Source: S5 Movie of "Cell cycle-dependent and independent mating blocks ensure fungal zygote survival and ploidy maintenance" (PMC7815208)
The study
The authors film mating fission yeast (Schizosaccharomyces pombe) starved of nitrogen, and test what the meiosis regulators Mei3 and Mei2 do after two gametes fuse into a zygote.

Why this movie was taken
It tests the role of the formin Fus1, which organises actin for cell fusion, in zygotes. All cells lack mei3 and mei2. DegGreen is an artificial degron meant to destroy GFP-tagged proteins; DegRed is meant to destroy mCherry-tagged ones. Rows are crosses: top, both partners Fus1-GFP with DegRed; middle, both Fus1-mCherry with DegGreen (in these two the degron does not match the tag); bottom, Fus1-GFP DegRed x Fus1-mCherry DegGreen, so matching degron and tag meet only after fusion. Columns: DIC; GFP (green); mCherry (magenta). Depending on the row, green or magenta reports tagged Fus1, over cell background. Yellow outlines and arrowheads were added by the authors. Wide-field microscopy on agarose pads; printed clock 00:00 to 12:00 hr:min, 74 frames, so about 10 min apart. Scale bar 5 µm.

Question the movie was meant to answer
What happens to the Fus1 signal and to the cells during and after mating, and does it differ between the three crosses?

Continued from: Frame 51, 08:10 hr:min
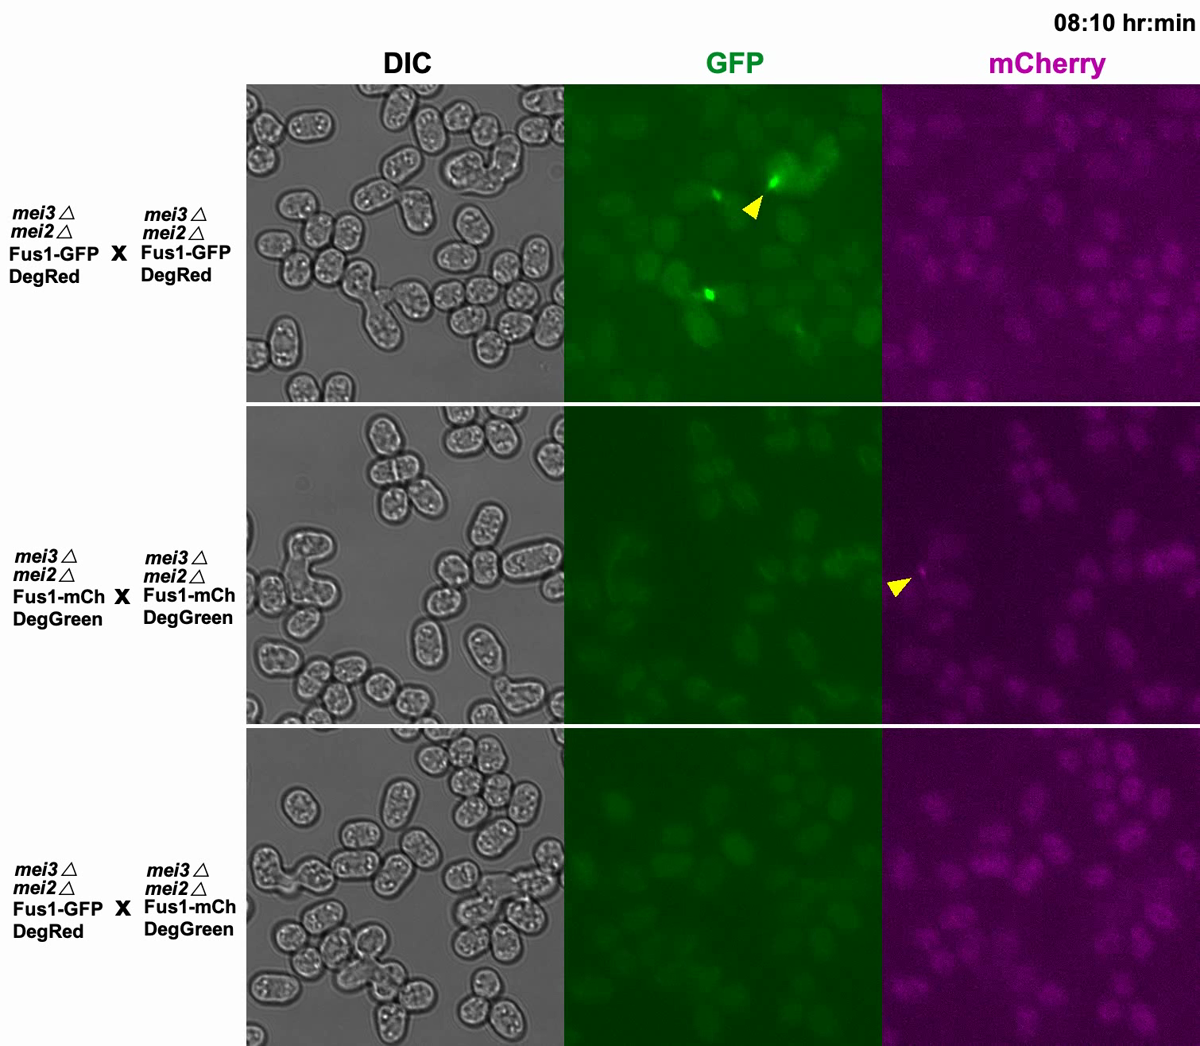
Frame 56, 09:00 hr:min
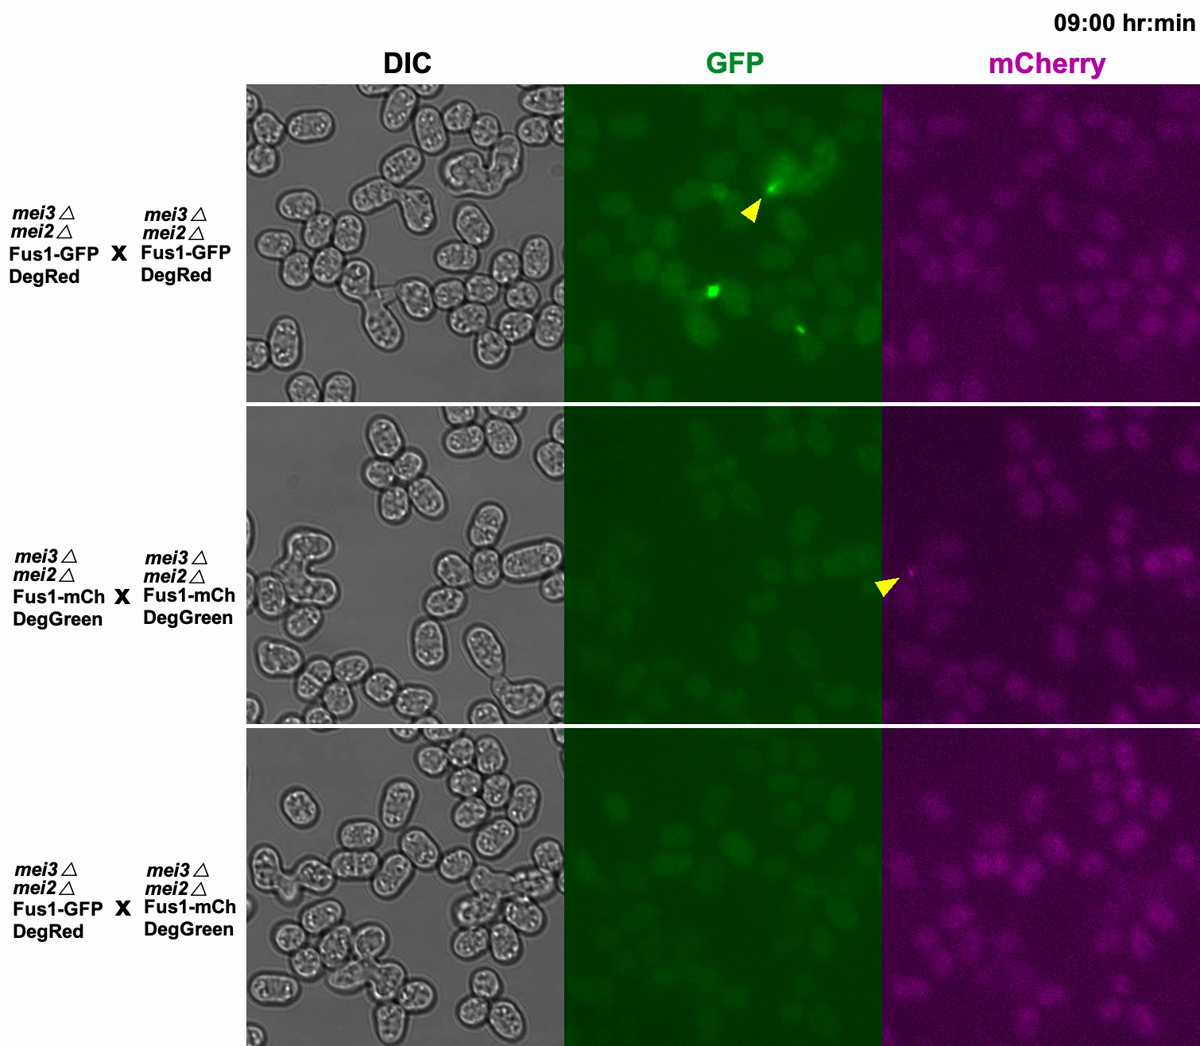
Another top-cross pair has probably just fused. Its Fus1-GFP focus lasts until about 08:50, then spreads into a dim patch by 09:00 as the two outlines join through a neck. This repeats the brief dispersal seen when the second control zygote formed, so whether this zygote rebuilds a focus is the next test.

The second zygote now reaches its third cell through a lengthening bridge, with the Fus1-GFP focus at the far end, larger and no longer flattened across the contact. The third cell's body, dim at 08:10, has brightened to match the zygote's, while unmated cells nearby have not changed. It may be inducing its own Fus1, or cytoplasm may have started to mix, although no opening is clear. The first zygote's focus is weaker but still at its lobe's edge. The middle zygote's faint Fus1-mCherry spot moves outward with a small bulge, probably growth directed by this polarity site. The doubtful Fus1-GFP spot in the neighbouring cluster is now a distinct focus, supporting a new fusion site.

Bottom-cross zygotes still assemble no focus, yet the third of them now also extends a lobe, from about 08:30. Growth of this kind therefore does not need a visible Fus1 focus. Septation and separation elsewhere show that some starved cells are still dividing.

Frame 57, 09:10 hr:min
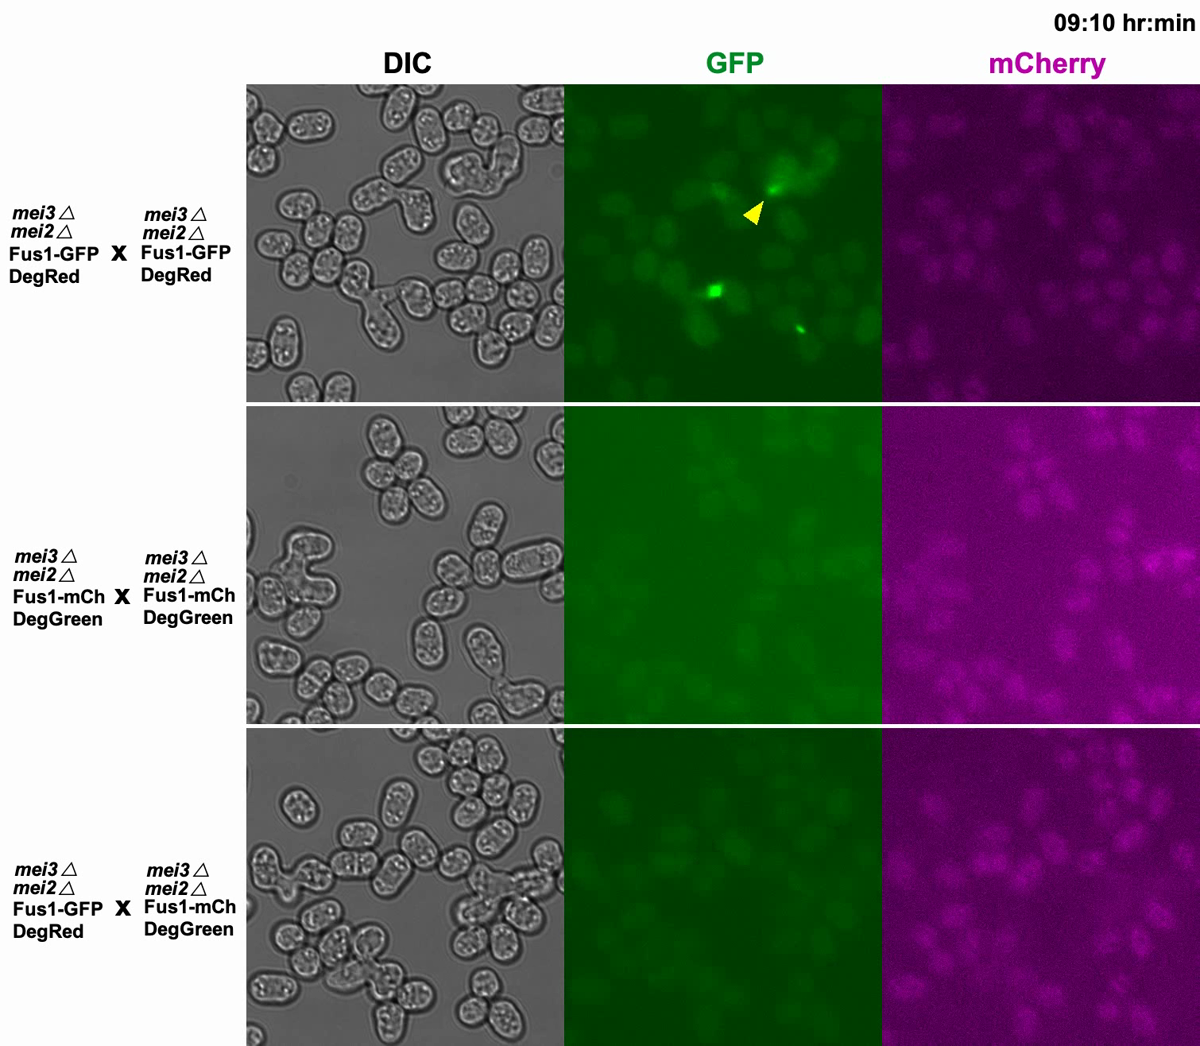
The control zygotes mostly hold their sites over these ten minutes. In the top cross, the second zygote's Fus1-GFP focus at the far end of its bridge is broader, and a faint haze lies on its zygote side. With the third cell's body now as bright as the zygote's, this could be Fus1-GFP spreading through an opening wall. It remains too slight to call a second fusion: the focus has not dispersed as it did when this zygote first formed, although the first zygote's focus also survived its fusion. The first zygote's focus dims a little but keeps its place, and the cluster's new focus persists. The newly fused pair still has only a dim patch, so it has not yet rebuilt a focus.

The middle zygote's Fus1-mCherry spot is no longer visible. This could be another round of disassembly, but background rises in both channels there, even outside the cells, and could hide so weak a spot. Its bulge is unchanged.

Bottom-cross zygotes show no focus and keep their three lobes. Background rises in that row too, strongly in mCherry, so this frame adds little to the evidence for Fus1 removal.

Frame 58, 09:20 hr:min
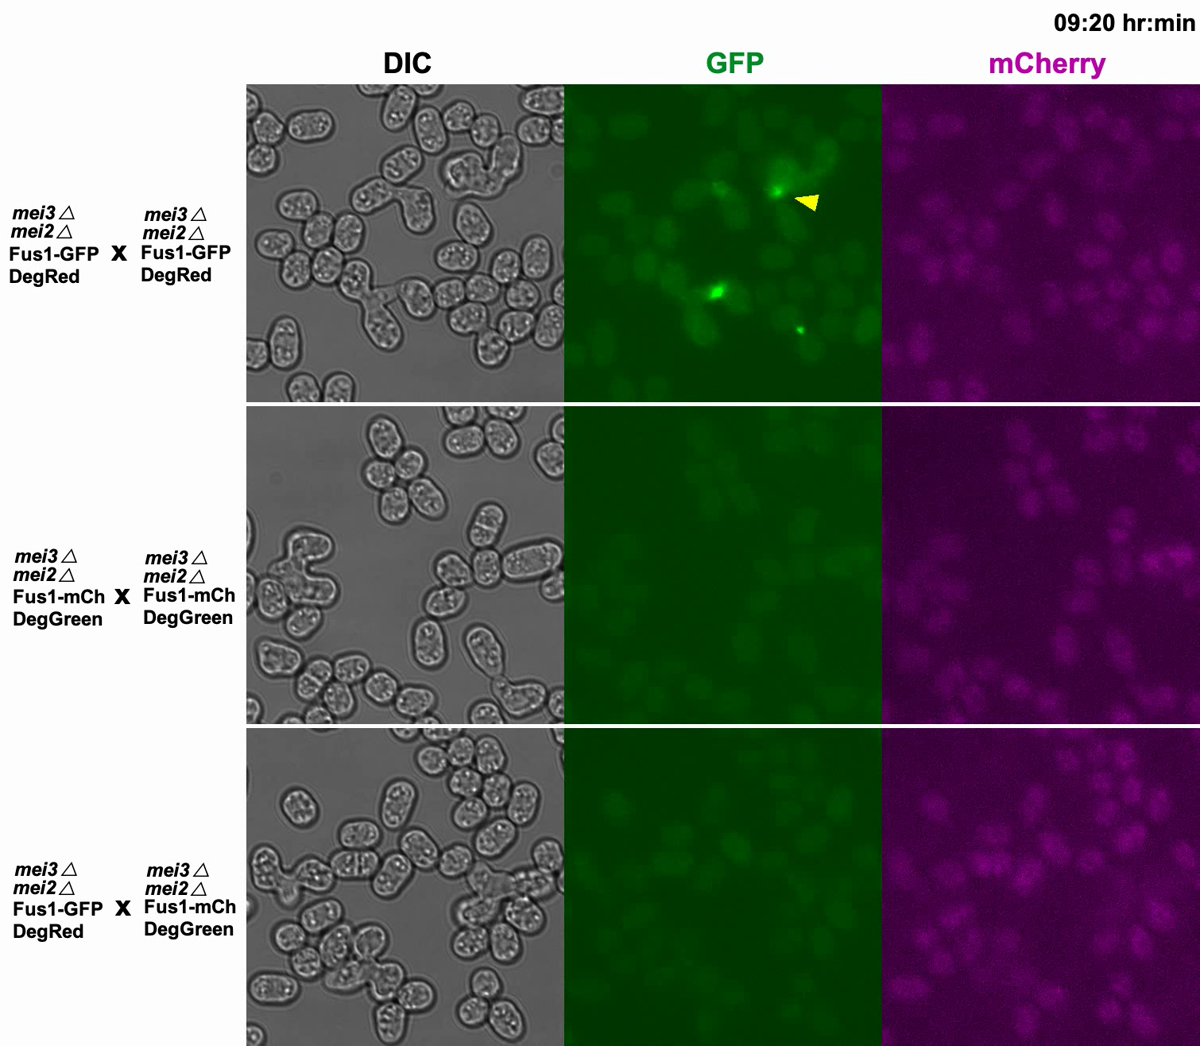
The second control zygote still concentrates Fus1 in the bridge to the third cell. Its Fus1-GFP focus has not dispersed, but it now lies lengthwise along the bridge, whereas at 08:10 it was flattened across the contact. Together with the equal brightness of the two cell bodies, this fits a wall that is opening, with Fus1-GFP on both sides. A persistent focus does not argue against it, because the first zygote kept its focus through its own fusion. Still, the two cells carry the same tag and the third could have raised its own Fus1, so re-fusion is suggested but unproven.

The first zygote's focus regains some brightness and slips about 0.7 µm along its lobe's edge, so its dimming was probably fluctuation rather than dismantling. The cluster's focus persists, while the newly fused pair keeps only a dim patch and has not clearly rebuilt a focus.

In the middle cross, the raised background has largely cleared, yet the zygote's Fus1-mCherry spot is still missing. Masking no longer explains this, leaving disassembly or drift out of focus. Bottom-cross zygotes remain without foci, consistent with sustained Fus1 removal, while their lobes stay extended.

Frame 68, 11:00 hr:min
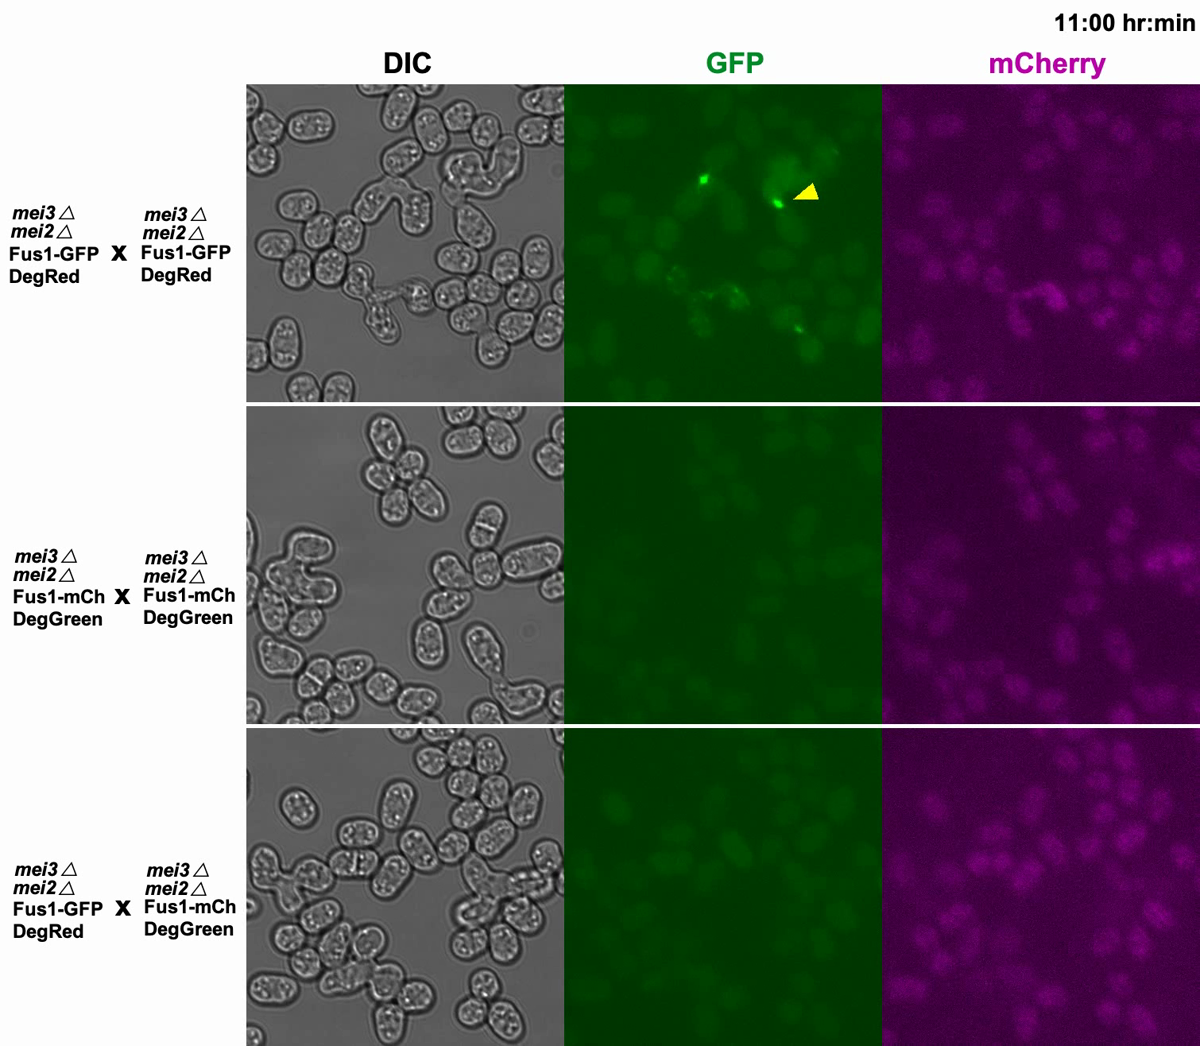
Re-mating has probably turned lethal for the second control zygote. In the top cross, its Fus1-GFP focus in the bridge to the third cell holds until 09:50. By 10:00 it has broken up, and zygote, bridge and partner have turned granular and shrivelled together, which looks like lysis. They may have briefly re-fused and then burst, or Fus1-directed digestion may have breached an unsealed wall. The specks that remain and the mCherry brightening, in cells without mCherry-tagged Fus1, are probably largely autofluorescence of dying material.

The newest zygote passes its test: from about 09:50 its dim patch condenses into a bright Fus1-GFP focus on the outer side of its bend, facing another cell. The first zygote's lobe has grown out behind its focus to reach a neighbouring cell, supporting directed growth. The cluster pair fuses too: its focus disperses, both cell bodies brighten by 10:40 and a neck joins them; a focus returns at 11:00, so this zygote also rebuilds Fus1.

Bottom-cross zygotes build no foci and stay intact, but all three lengthen their lobes. Fus1 loss therefore spares polarised growth, and probably removes the fusion step instead. The middle zygote's lobe likewise enlarges although its Fus1-mCherry spot has not returned.

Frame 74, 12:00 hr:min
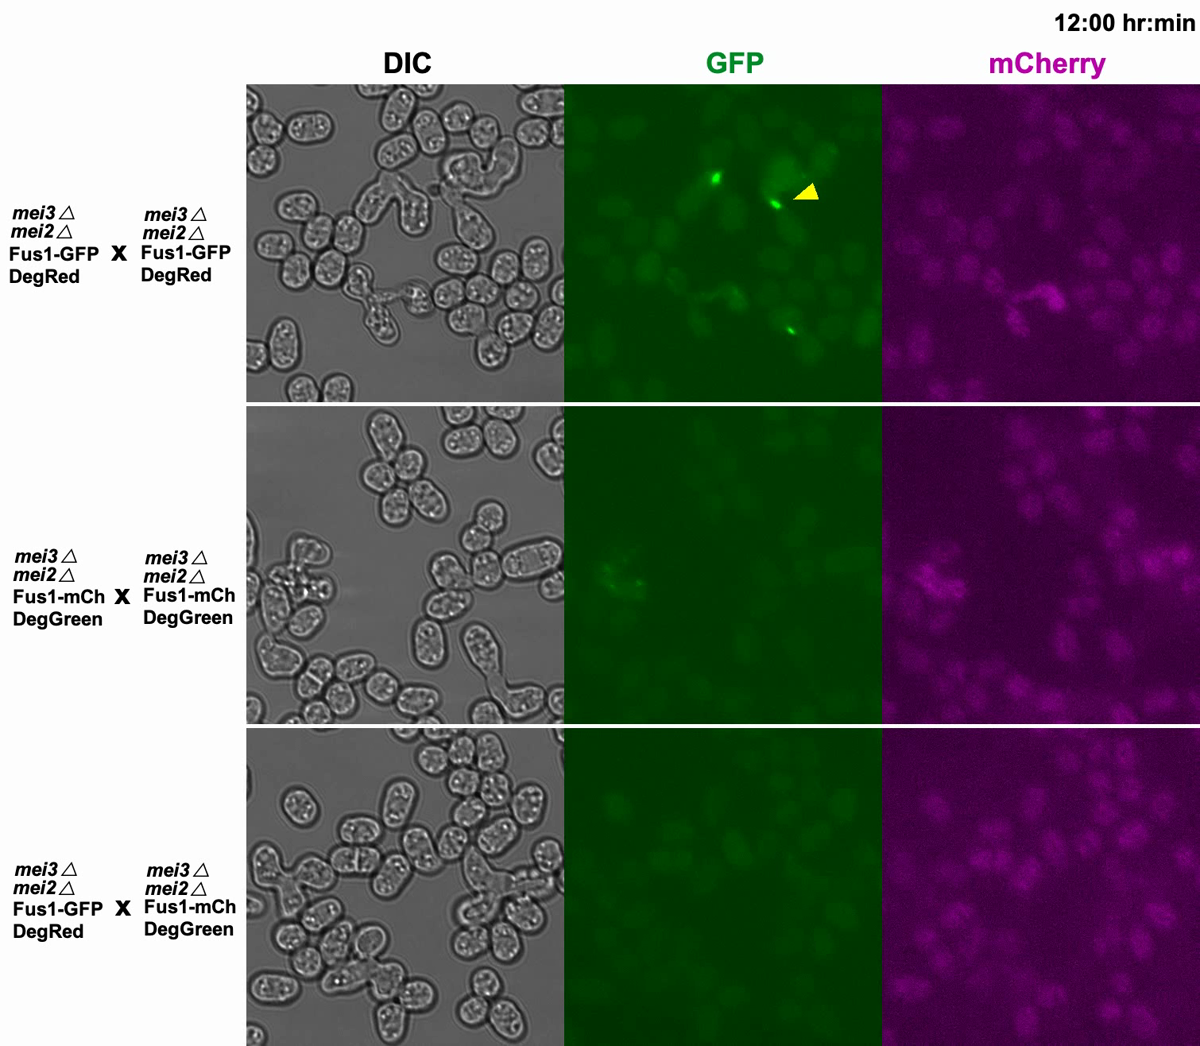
A second control zygote has died: the middle-cross zygote turns granular at 11:10 and shrivels, while its neighbours stay outlined. Its mCherry signal then brightens, and GFP specks appear although it carries no Fus1-GFP, so both are probably autofluorescence of dying material. A failed re-fusion at its lobe could explain this death, but no Fus1-mCherry focus was visible beforehand. That absence is weak evidence: another middle-cross pair, long in tip contact, gains a smooth open neck by about 11:50 without a visible Fus1-mCherry focus, so this tag can fall below detection even at a first fusion.

In the top cross, the newest zygote keeps its Fus1-GFP focus at the tip of a bulge growing from its bend into the adjacent cell. The first zygote keeps its focus where its lobe meets a partner that now tapers toward it, suggesting mutual courtship without proven fusion. The cluster zygote's rebuilt focus weakens, then sharpens by 12:00.

Bottom-cross zygotes end intact and focus-free, their three lobes reaching or lying beside neighbours without an opening. Across the crosses, this supports the idea that removing Fus1-GFP after fusion blocks new fusion sites while courtship-like growth goes on; loss of Fus1-mCherry remains unshown.

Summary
Starved fission yeast gametes gather the formin Fus1 at partner contacts, where it is known to organise actin for delivering wall-digesting enzymes (PMC9671092). Clear Fus1-GFP foci formed from about 01:10 (top) and 03:10 (bottom), while some cells still divided. The first pair in each cross joined between about 03:10 and 04:50; bottom pairs passed GFP to their dim partners at 03:10, 04:50 and 05:40. These zygotes lack Mei3 and Mei2 and cannot enter meiosis normally. All four top zygotes kept or rebuilt Fus1 foci at sites facing other cells, the last by 11:00, and several grew outward behind them. Two control zygotes collapsed: one together with its intended partner by 10:00 (top), one from 11:10 (middle). In the bottom cross, each Fus1-GFP focus vanished within about an hour of mixing, all by 06:20, and none returned. Those three zygotes stayed intact, but all grew new lobes, starting near 05:10, 06:00 and 08:30, so polarised growth continued.

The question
Yes, the crosses differ, but the movie answers only partly. Fus1 foci mark first mating contacts in the top and bottom crosses. After fusion, top zygotes keep or rebuild strong foci (06:30 to 12:00); the middle zygote shows a weak, intermittent Fus1-mCherry spot (04:20 to 09:00) before dying. Bottom zygotes have no focus after 06:20 and survive to 12:00. The two older bottom pairs lost about half their total GFP while control zygotes did not over a similar time, which supports removal of Fus1-GFP by the matched degron and loss of the ability to build another fusion focus. Fus1-mCherry loss is not shown: no clear bottom-row mCherry focus ever formed, and in the middle cross a pair joined with none visible. No second fusion is certain, zygotes are few, and the link between Fus1 and death is suggestive only.

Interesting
1. All three bottom-cross zygotes grow lobes without a visible Fus1 focus (05:10 onward). Cells deleted for fus1 are known to pair yet never fuse (PMC11750111), so courtship-like growth may persist while the fusion step is lost. I am confident of the outgrowth, less of its cause. Imaging active Cdc42, with and without pheromone receptors or nearby partners, would test this.

2. A top-cross zygote and its intended partner collapsed together at 10:00. From 08:20 to 09:10 the partner's GFP rose to match the zygote's, and the Fus1-GFP focus turned from lying across the contact to lying along the bridge. They may have re-fused and then burst, or the partner may have induced its own Fus1 before unsealed walls gave way. Collapse is clear; the mechanism is uncertain. A cytoplasmic fluorescent protein in one partner, with a membrane-integrity dye and faster imaging, would separate these.

3. Control foci may disperse, return and shift along the cortex before facing a neighbour (05:50 to 08:10, and 09:00 to 11:00). Zygotes may explore for pheromone as gametes do (PMC6070293). I am moderately confident for Fus1-GFP, less for the weak mCherry spot, which could leave focus. Three-dimensional imaging with controlled pheromone sources would test it.

